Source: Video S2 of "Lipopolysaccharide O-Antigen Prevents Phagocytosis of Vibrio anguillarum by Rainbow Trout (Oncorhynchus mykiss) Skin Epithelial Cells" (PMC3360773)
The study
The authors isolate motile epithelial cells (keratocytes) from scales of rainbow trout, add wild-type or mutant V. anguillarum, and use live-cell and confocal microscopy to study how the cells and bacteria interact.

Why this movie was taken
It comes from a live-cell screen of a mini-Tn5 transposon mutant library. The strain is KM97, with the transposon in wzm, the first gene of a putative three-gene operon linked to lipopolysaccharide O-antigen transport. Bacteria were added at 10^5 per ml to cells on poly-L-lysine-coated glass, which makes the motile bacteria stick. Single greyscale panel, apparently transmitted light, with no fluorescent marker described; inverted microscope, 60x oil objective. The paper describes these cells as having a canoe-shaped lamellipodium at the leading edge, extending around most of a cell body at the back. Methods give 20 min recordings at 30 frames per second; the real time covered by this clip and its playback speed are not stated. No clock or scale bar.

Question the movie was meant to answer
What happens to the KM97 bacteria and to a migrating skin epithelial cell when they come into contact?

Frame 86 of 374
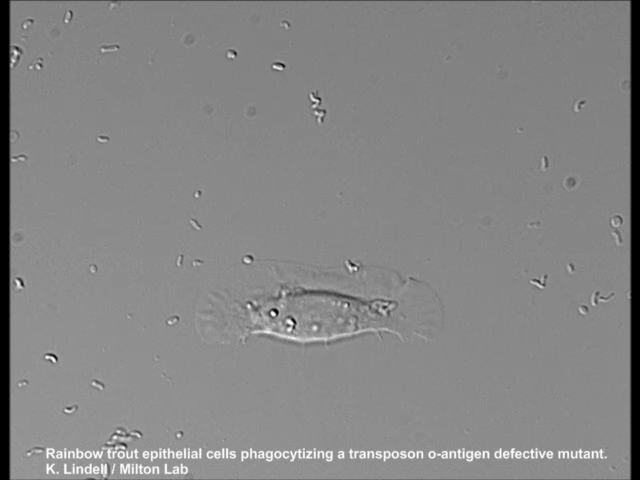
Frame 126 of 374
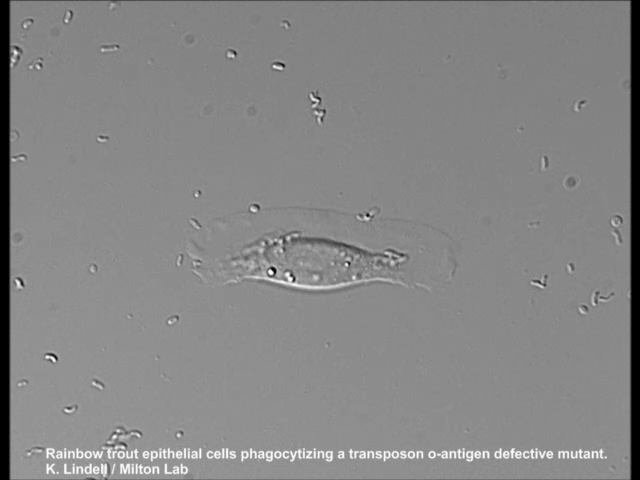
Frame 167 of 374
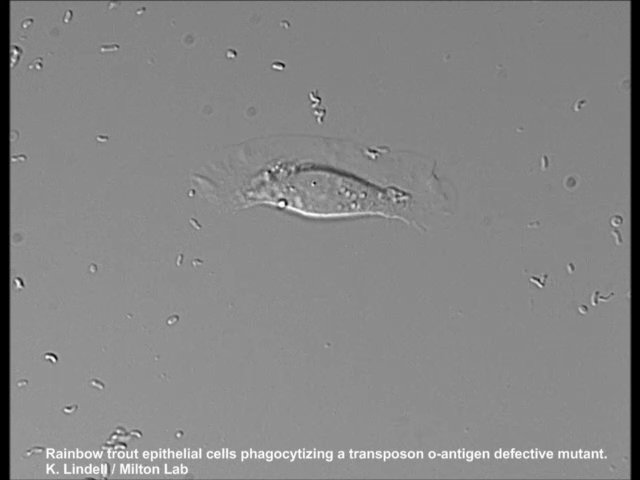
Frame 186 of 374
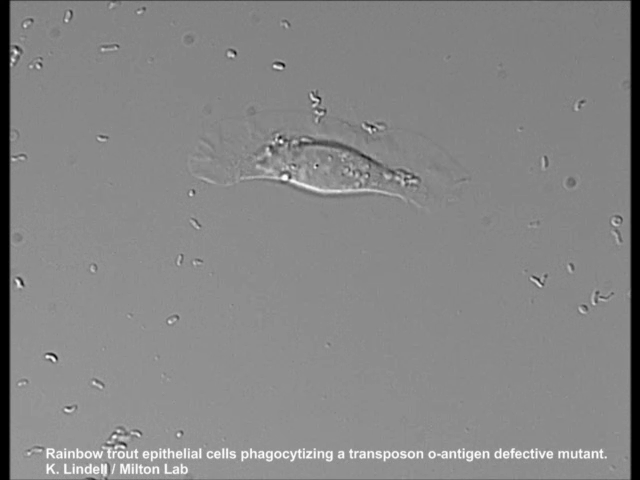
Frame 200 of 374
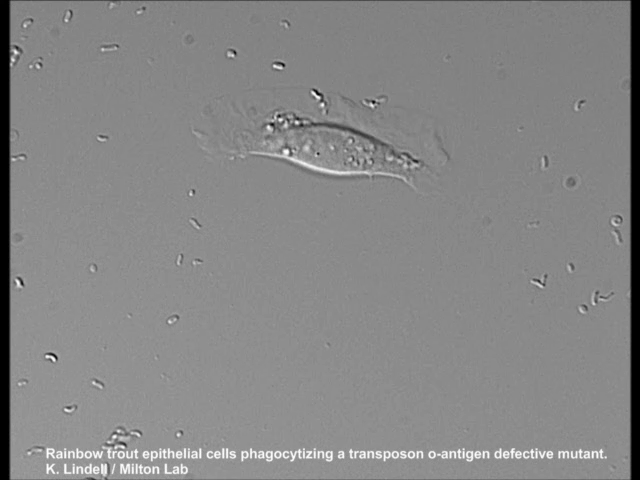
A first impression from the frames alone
Binding at the edge and transport to the body are separate steps with very different delays. Seen: the first stack reaches the body within roughly 25 frames of contact. The second pair stays at or near the edge, freely turning, for well over 100 frames before reaching the far shoulder by about 255-260. During that wait the same lamellipodium overgrows the zigzag cluster. Inference: commitment is decided locally, perhaps by contact area, number of bonds or coupling to actin, rather than by the state of the whole cell.

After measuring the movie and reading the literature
Captured bacteria can wait before being drawn in
On one crawling fish skin cell, some bacteria were swept back to the cell body soon after touching its front edge, while two rode the edge much longer, slipped back and returned before finally reaching the body.

What cannot be tested here comes first. There is no actin label, no inside/outside stain, no test of attachment and no clock, so binding, commitment and coupling to actin are inference. This is one cell with two long riders.

A trout keratocyte crawls up the field, meeting O-antigen-defective bacteria stuck to glass. The question is whether capture at the edge and carriage to the body are separate steps.

The contrast in delay is real. The first stack touches the edge near frame 14-18, hardly moves until about 30-33, then travels rearward over the glass and reaches the body by 38-43. The second pair touches near 80 and is carried forward to 229. It then moves rearward at 2.8 px per frame and meets the body by 234-238. The reader's 255-260 is too late. Meanwhile the zigzag cluster, met near 187, is overgrown and reaches the body at about 228-240.

So 2 of 2 tracked clumps show a hold, then an abrupt rearward run, with holds differing about tenfold. The body did not merely catch up. The stack's speed depends on the fit window (1.3-1.9), so a shared transport speed is not shown. Delays are approximate because frames 91-201 contain duplicates.

The wait was not steady. At 137-157 the pair stopped over the glass, the edge folded around it, and it lay almost against the body; it then returned to the edge. A round bacterium, which the reader did not mention, lay behind the edge at 64-74, jumped forward at 75-77, rode the edge to about 144, then moved back to the body. Thus 2 of 2 long riders went inward and came back, which argues against early commitment.

The claim that whole-cell state does not matter is not supported. Both riders fell inward together, and ruffling was higher during early and late transports. Yet ruffling was lowest at 138-158, and the pair waited through ruffled 201-228 beside a cluster being taken in. Local and shared factors both remain open.

In 1 of 4 other movies (delta-wzt) a round bacterium rides the crest for about 90 frames while others go in. A wild-type rod is also pushed along the edge for about 50 frames and left outside, so riding alone does not prove attachment.

The paper reports adhesion, ruffling and transport, without timing in the passages read. Macrophages hold E. coli for many minutes before pickup, and edge-bound beads move rearward with actin. This is a new case of a known kind.

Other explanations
1. Passive pushing: the pair is snow-ploughed unbound until caught by a ruffle. For: forward motion, free turning, 1 wild-type rod at the edge. Against: it stays with one cell for about 190 px, drops far behind the edge at 148-157 and returns rather than being left behind. About 0.35 for the early ride; not excluded. It is the reader's own refuting condition.
2. Whole-cell ruffling sets transport. For: higher index at 14-45 and 201-260; two distant objects fall inward together at 137-157. Against: the pair stays at the edge through ruffled 201-228; the index is lowest at 138-158; the index is raised by the bacteria themselves. About 0.35 as contributor, 0.1 as sole cause.
3. Edge geometry or position. For: the pair sits at a lobe boundary or notch, the round one at the left crest. Against: the first stack entered at nearly the same x (362 versus 354) and went in quickly. About 0.25 as contributor.
4. One broad continuous delay distribution. In about seven contacts judged by eye, most took about 10-50 frames and two about 110 and 155. Too few to reject; about 0.4.
5. Video artefact. Duplicates and uneven sampling distort 91-201, but the body moved only 3.2 px at the 19 px step, and the 75-77 and 229-236 events lie outside the duplicated stretch. 0.03.

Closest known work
Nearest opened: PMC3791455: macrophages hold surface-bound E. coli by filopodia for up to 40 min without displacing them; pickup follows only when a lamellipodium goes underneath. Same: holding and uptake are separable with very variable delay. Differs: macrophage filopodia, bacteria still on glass, no edge-to-body transport.
PMC3360773 (opened): same movie; attachment at the edge, ruffling and transport. Differs: no delays or separate steps.
PMC5299216 (opened): beads put on the edge of a 3T3 lamellipodium move rearward, driven mainly by actin polymerisation; its introduction describes clutch and slipping in fish keratocytes. Differs: beads, no long hold or return.
PMC12462119 (opened): salmon keratocytes and bacteria, mainly gene expression; no kinematics in passages read.
Left as new: only the timing contrast and the two inward-and-back excursions of bacteria on one trout keratocyte.
Lead from memory, not found or opened: 1989-1991 keratocyte work on forward transport of particles at the leading edge, and latency before bead coupling to retrograde flow in growth cones. If these hold, the remaining novelty is smaller.

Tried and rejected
The first automatic track of the pair jumped onto the body after about 142 and was replaced by a hand-seeded track checked on images. The first script failed on an import. 'Arrival' as mere overtaking by the body was rejected: motion is rearward over the glass. A recording jump as cause of the forward steps was rejected by body registration. Ruffling as sole cause was rejected by 201-228 and by the low index at 138-158. The edge and contact frames were judged by eye, not segmented; the zigzag was not tracked to the end. Four further searches gave no closer match.

